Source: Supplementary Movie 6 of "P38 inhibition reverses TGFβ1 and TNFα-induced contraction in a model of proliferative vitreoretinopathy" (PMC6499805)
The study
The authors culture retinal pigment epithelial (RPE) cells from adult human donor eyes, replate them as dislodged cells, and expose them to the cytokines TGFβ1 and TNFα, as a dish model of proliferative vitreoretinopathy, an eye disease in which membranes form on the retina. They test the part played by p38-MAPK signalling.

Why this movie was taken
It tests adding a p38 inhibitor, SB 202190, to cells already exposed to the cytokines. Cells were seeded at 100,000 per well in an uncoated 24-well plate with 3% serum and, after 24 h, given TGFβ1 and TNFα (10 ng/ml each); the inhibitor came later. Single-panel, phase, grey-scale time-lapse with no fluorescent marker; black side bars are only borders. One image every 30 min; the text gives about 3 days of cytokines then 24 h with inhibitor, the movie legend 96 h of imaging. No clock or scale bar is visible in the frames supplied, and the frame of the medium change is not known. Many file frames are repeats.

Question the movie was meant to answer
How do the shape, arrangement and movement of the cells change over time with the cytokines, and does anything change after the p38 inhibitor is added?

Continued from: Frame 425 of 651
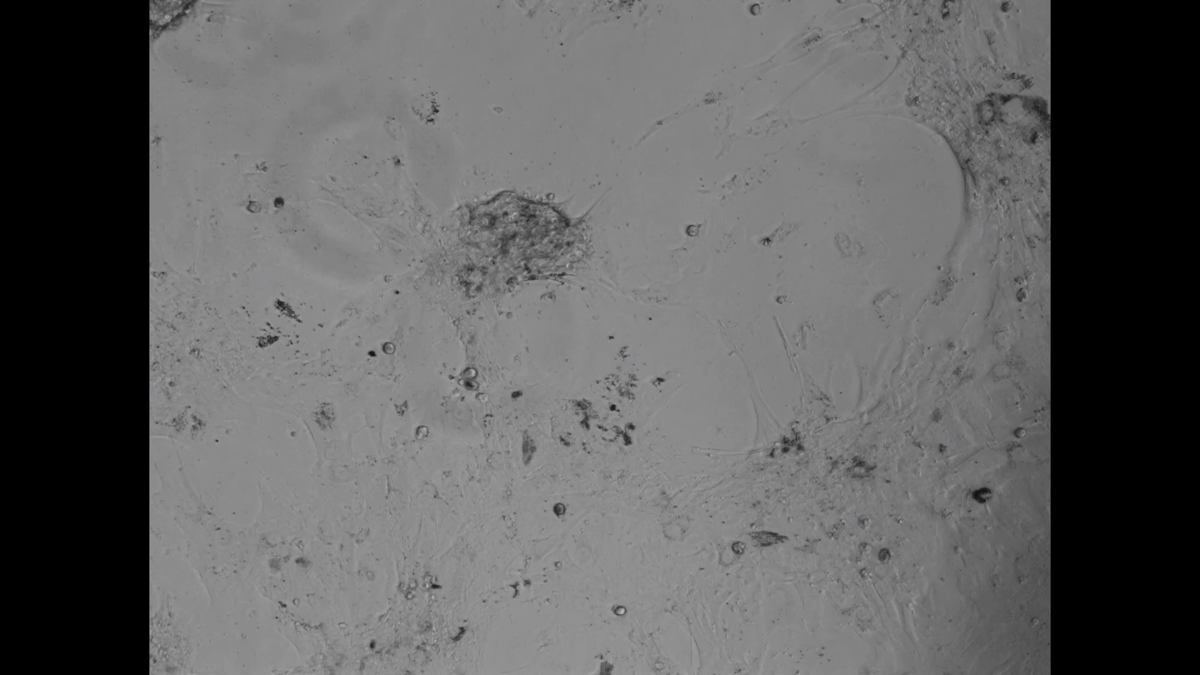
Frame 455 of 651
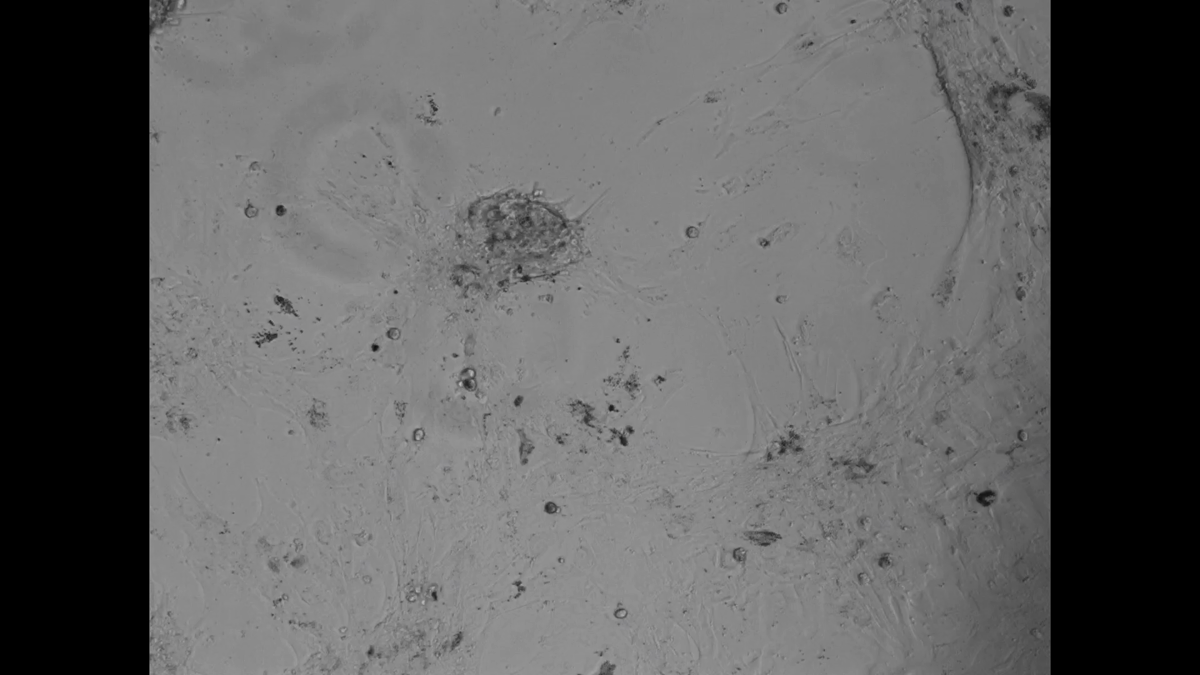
The RPE layer is still under tension, and this image is probably one of the last before the drug rather than the first after it. The image holds still while a caption adding SB 202190 to both cytokines comes and goes, so that pause is not biological quiescence. The one new image that follows carries no caption, and the dish has not moved, so there is no sign yet that medium has been added.

In that single step the tissue beside the large pigmented cell loses its projecting upper corner. Its deeply scooped border retracts into a steeper, straighter and darker edge, as expected when one anchor of a taut margin fails. Such a rapid release without visible handling suggests that the cytokine-driven tension was still enough to break anchors. The central aggregate hardly changes in size or darkness, so its condensation may be near a limit, and the lower pigmented band largely holds its place. A nearby pigmented spindle turns more triangular, so cells still reshape, as they did earlier.

Nothing in this step should be credited to p38 inhibition. SB 202190 blocks p38α/β kinase activity, and any effect would have to appear in cells known to have received it.

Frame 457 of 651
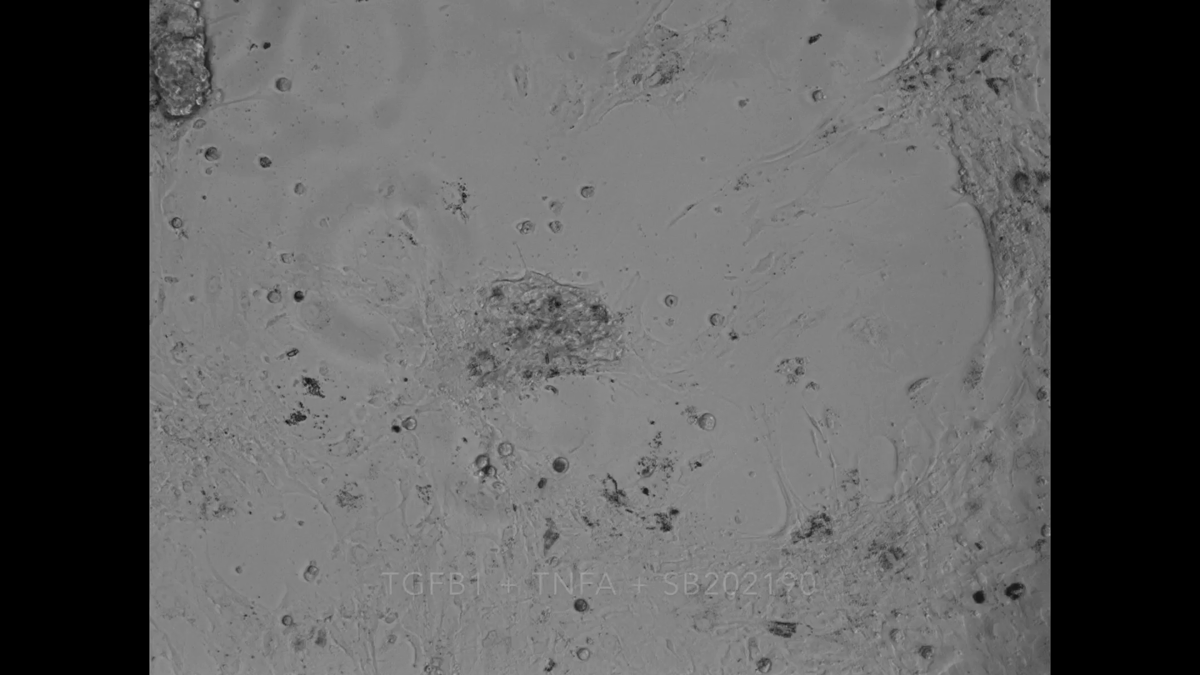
The RPE cells have probably just had their medium changed, and the contracted aggregate is loosening for the first time. The whole field jumps in one step as the inhibitor caption appears over the moving image, so the plate was probably handled here, and this is the likeliest start of exposure to SB 202190.

Allowing for that jump, the aggregate is broader, by about a fifth, and more angular. It loses much of its dark, smooth rim, and its elongated cells become distinguishable. The upper border beside the large pigmented cell also frays, while its lower curve and the lower pigmented band largely hold. Lower actomyosin tension would let piled cells flatten this way, and p38 can act on actin through MK2 and HSP27 (PMC3117753). But cooling, fluid shear or refocusing could contribute, and the elapsed time is unknown.

The extra round cells may be loosened or drifting. The dense mass near one corner was merely brought into view.

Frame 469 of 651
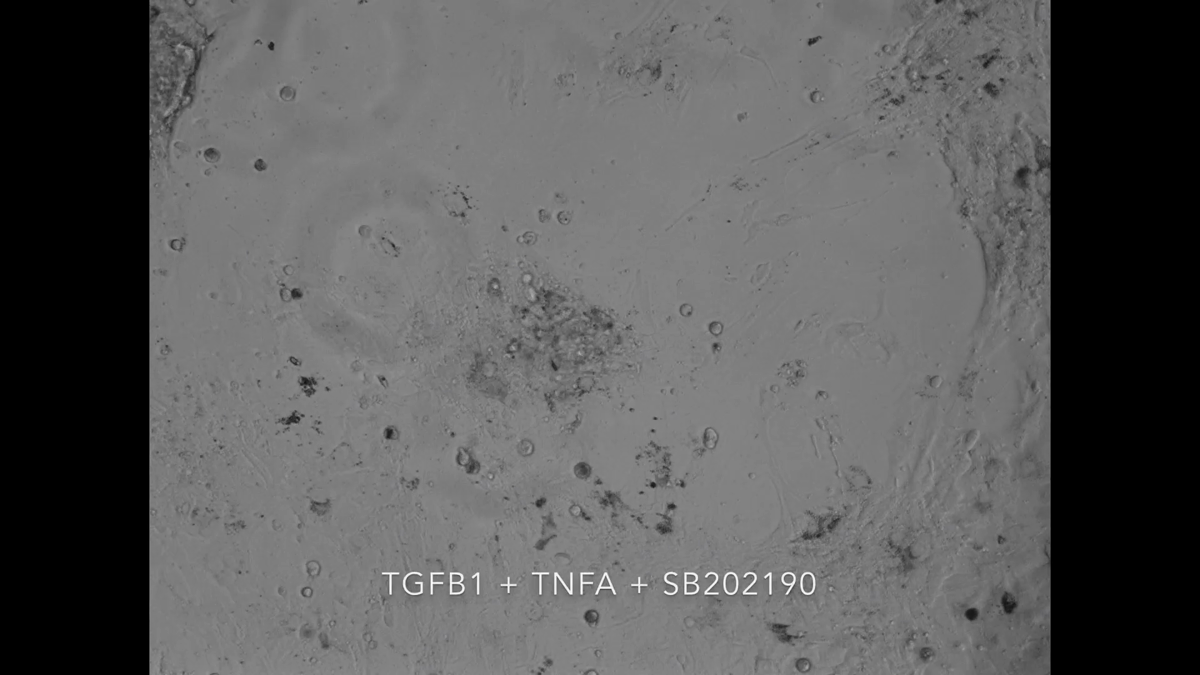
The contracted RPE aggregate keeps loosening over about 2 h, now progressively rather than in a single jump, but it is not yet spreading outward. Its smooth upper rim goes first. Parallel strands then stand out briefly along its lower edge before losing definition, leaving a looser, granular patch of much the same width, with a diffuse border and distinct round cells on it. The dense mass at the corner also softens, while the taut margin across the opening becomes fainter and less sharply drawn, with elongated cells fanning along its lower end.

Similar loosening at separate sites, continuing after the handling step, fits falling actomyosin tension, perhaps through reduced p38–MK2–HSP27 support of actin. Myosin itself need not be the target: in trabecular meshwork cells given TGFβ2, a p38 inhibitor did not lower myosin light-chain phosphorylation, whereas a ROCK inhibitor did (PMC4370581). Weaker cell–cell adhesion could also contribute, and focus drift may exaggerate the fading of flat cells. Without a vehicle-change control, inhibitor specificity remains unproven.

Pigmented cells below still change shape, so motility is not abolished. The openings remain largely bare: release of contraction has not yet rebuilt an epithelium.

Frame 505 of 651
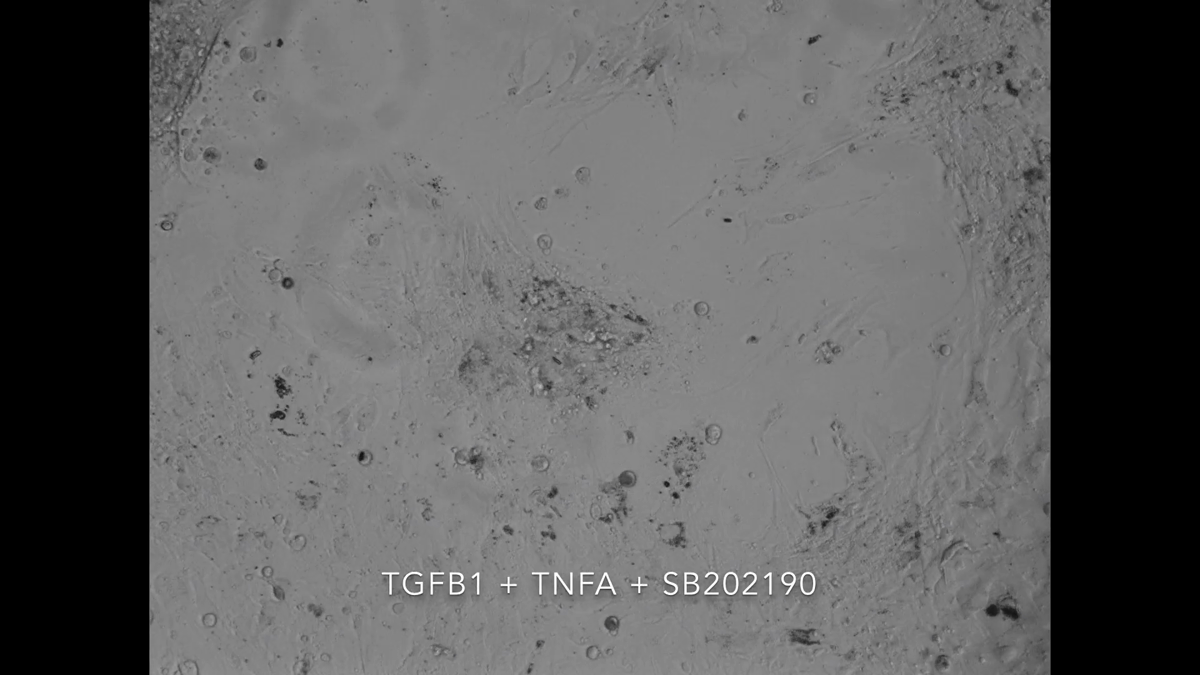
The RPE cells are moving from relaxation to re-spreading, with slender cells now leaving the former contraction sites. The taut curved margin across the opening disappears early in this interval, and loose elongated cells take its place. More gradually, fine parallel cells fan out from the upper side of the central aggregate, others lengthen in the small group above the opening, and the corner mass broadens with streaks along its edge. The aggregate flattens but stays roughly where it was, its melanin clumps more separated.

Outward spreading at several sites argues against passive loosening or lost adhesion alone: cells must grip the plastic and protrude. Lower contractile tension under p38 inhibition probably lets Rac-driven protrusion prevail, though fresh medium could also help, and sharper focus may reveal cells already present.

The spreading cells remain spindle-shaped, with no cobblestone packing, so contraction appears to reverse before any visible return to epithelial form. Round cells persist, and much of the opening still looks bare.

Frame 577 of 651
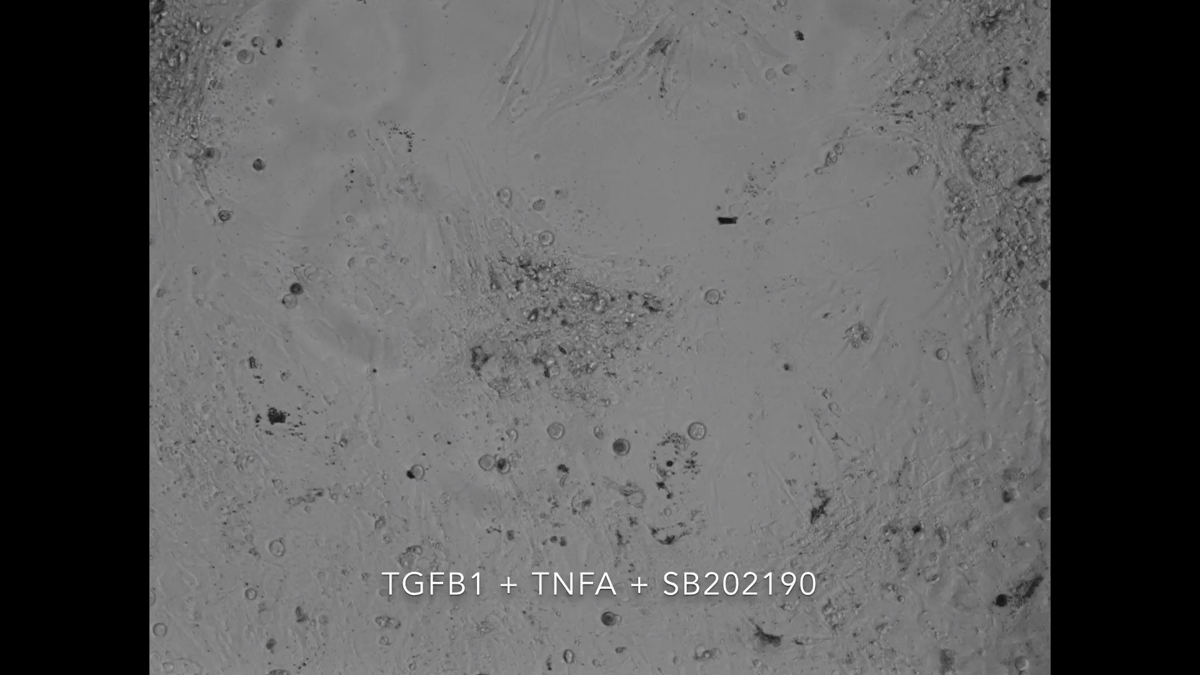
The RPE cells have settled into slow spreading, and no new taut margin or tearing appears although the caption still lists both cytokines. That persistence fits sustained loss of actomyosin tension better than a brief handling disturbance, but without a vehicle control, fresh medium remains a possible contributor. The corner mass loses its sharp border and extends downward as a looser fringe, while spindles above the opening become longer and broader. The central aggregate frays slightly but stays in place, perhaps held by residual matrix and cell contacts.

Individual cells still protrude and retract: one slender cell reaches from the far-side tissue into the opening, then shortens late to a compact body. Below, a pigmented slab becomes triangular and shifts, and another pigmented cell gathers its scattered granules into a clump. Motility therefore continues under p38 inhibition.

Several round cells remain round and near their earlier neighbours, so they are probably poorly attached or dying rather than spreading. No cobblestone epithelium has formed.

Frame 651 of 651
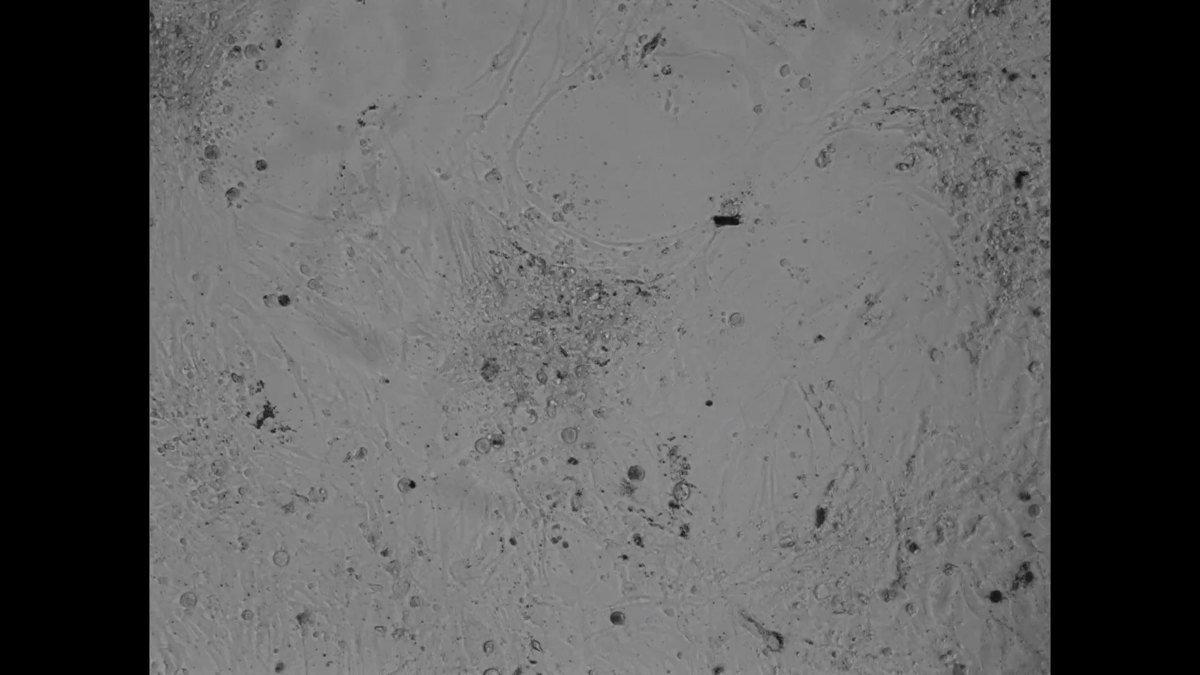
The RPE cells are now bridging the opening's edges, so under p38 inhibition they remain able to spread and join up. Slender cells from the small group above and from the central aggregate gradually lengthen toward each other until they line a rounded bare area. One thin strand ends at a black, straight-edged block on its margin. That block stays fixed while it doubles in size, so it is probably a crystal rather than a cell; if it is inhibitor leaving solution, the dose may be falling. Cells commonly line a gap this way by guiding along one another and protruding, but the smooth curve may also carry some tension, so my statement that no taut margin forms no longer holds fully. Unlike before the drug, no tearing or recoil follows.

The aggregate loosens further and spreads by about a quarter in area, its lower edge fraying into separate cells, while flat cells cover more of the rest of the opening. Pigmented cells nearby regroup granules or grow tails. One round cell shifts into a pigmented cluster, perhaps carried by spreading neighbours.

By the end, the cells have relaxed and re-spread but remain spindle-shaped, with no cobblestone sheet. This fits p38 supporting contraction more than motility, although a vehicle control is needed.

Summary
Dislodged adult RPE cells lose their neighbours' restraint and, under TGFβ1 and TNFα, probably enter a mesenchymal, contractile state. Each image fills three file frames, so 30 min per image gives the times below once the held caption image is left out. The cells begin sparse, many of them round (frame 1), and over about 34 h flatten, elongate and reshape individually (frame 203). Spindle cells align regionally by about 46 h (frame 275). The layer first tears at about 55 h (frame 329) and has several gaps by 60 h (frame 359). By 67–71 h (frames 401–425) it condenses into a dense aggregate as its cables fail in sequence, as expected when actomyosin tension exceeds adhesion. A field jump with the inhibitor caption marks the probable medium change at about 3 days (frame 457), matching the stated 3 days of cytokines. The aggregate and corner mass lose their dark borders within about 2 h and send out slender cells by about 8 h (frame 505). By the end, about 32 h later by image count although the text says 24 h, the aggregate covers nearly twice its pre-drug area. The bare-looking share of the analysed field has fallen from about a quarter to a tenth, but no cobblestone epithelium has formed.

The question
Largely answered for what happens, less for why. Under cytokines, cells go from scattered and round to flat and elongated, align in bands, then tear the layer open and contract into an aggregate (frames 203, 275, 329–425). After SB 202190 is added, the contracted masses relax at several sites and cells re-spread while still moving (frames 457–651). The study's other movies sharpen this. Untreated cells and cells given either cytokine alone also elongate and align in patches but keep an intact layer without aggregates, so elongation is not specific, whereas tearing and condensation are seen only with both cytokines. In two recordings with both cytokines and no inhibitor, dense masses form and stay dense to the end; in one they round up, merge and remain compact. Spontaneous relaxation is therefore less likely, and p38 probably helps maintain contraction. The remaining gap is a matched change to vehicle alone, because the handling jump coincides with the first loosening.

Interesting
1. Contraction proceeds by slow loading and sudden anchor failure: an opening clears within one image, a strand straightens, margins recoil, and the aggregate shifts away from the side that let go (frames 329–425). Adhesion strength may therefore decide where membranes tear. I am fairly confident of the pattern, less of the forces. Traction force microscopy and laser cutting of cables would test it.

2. Aggregates relax, but the spreading cells stay spindle-shaped (frames 505–651). Contractility may reverse sooner than mesenchymal identity. However, untreated cells in this dish form no cobblestone sheet either, so its absence says little about whether the drug restores epithelial identity. Confidence is moderate. Longer follow-up with staining for ZO-1, αSMA and phospho-myosin, plus a vehicle control and a second p38 inhibitor, would help.

3. Under the inhibitor, slender cells line a new smooth, rounded gap (frame 651). This could be residual tension through p38-independent Rho–ROCK, which drives myosin phosphorylation in TGFβ2-treated trabecular meshwork cells even when p38 is blocked (PMC4370581), or simply contact guidance. A growing crystal-like block at the gap's edge (about frames 469–651) could even mean inhibitor is leaving solution. Confidence is low. Laser ablation of the rim, ROCK inhibition and drug measurement would separate these: a tense rim should recoil when cut.

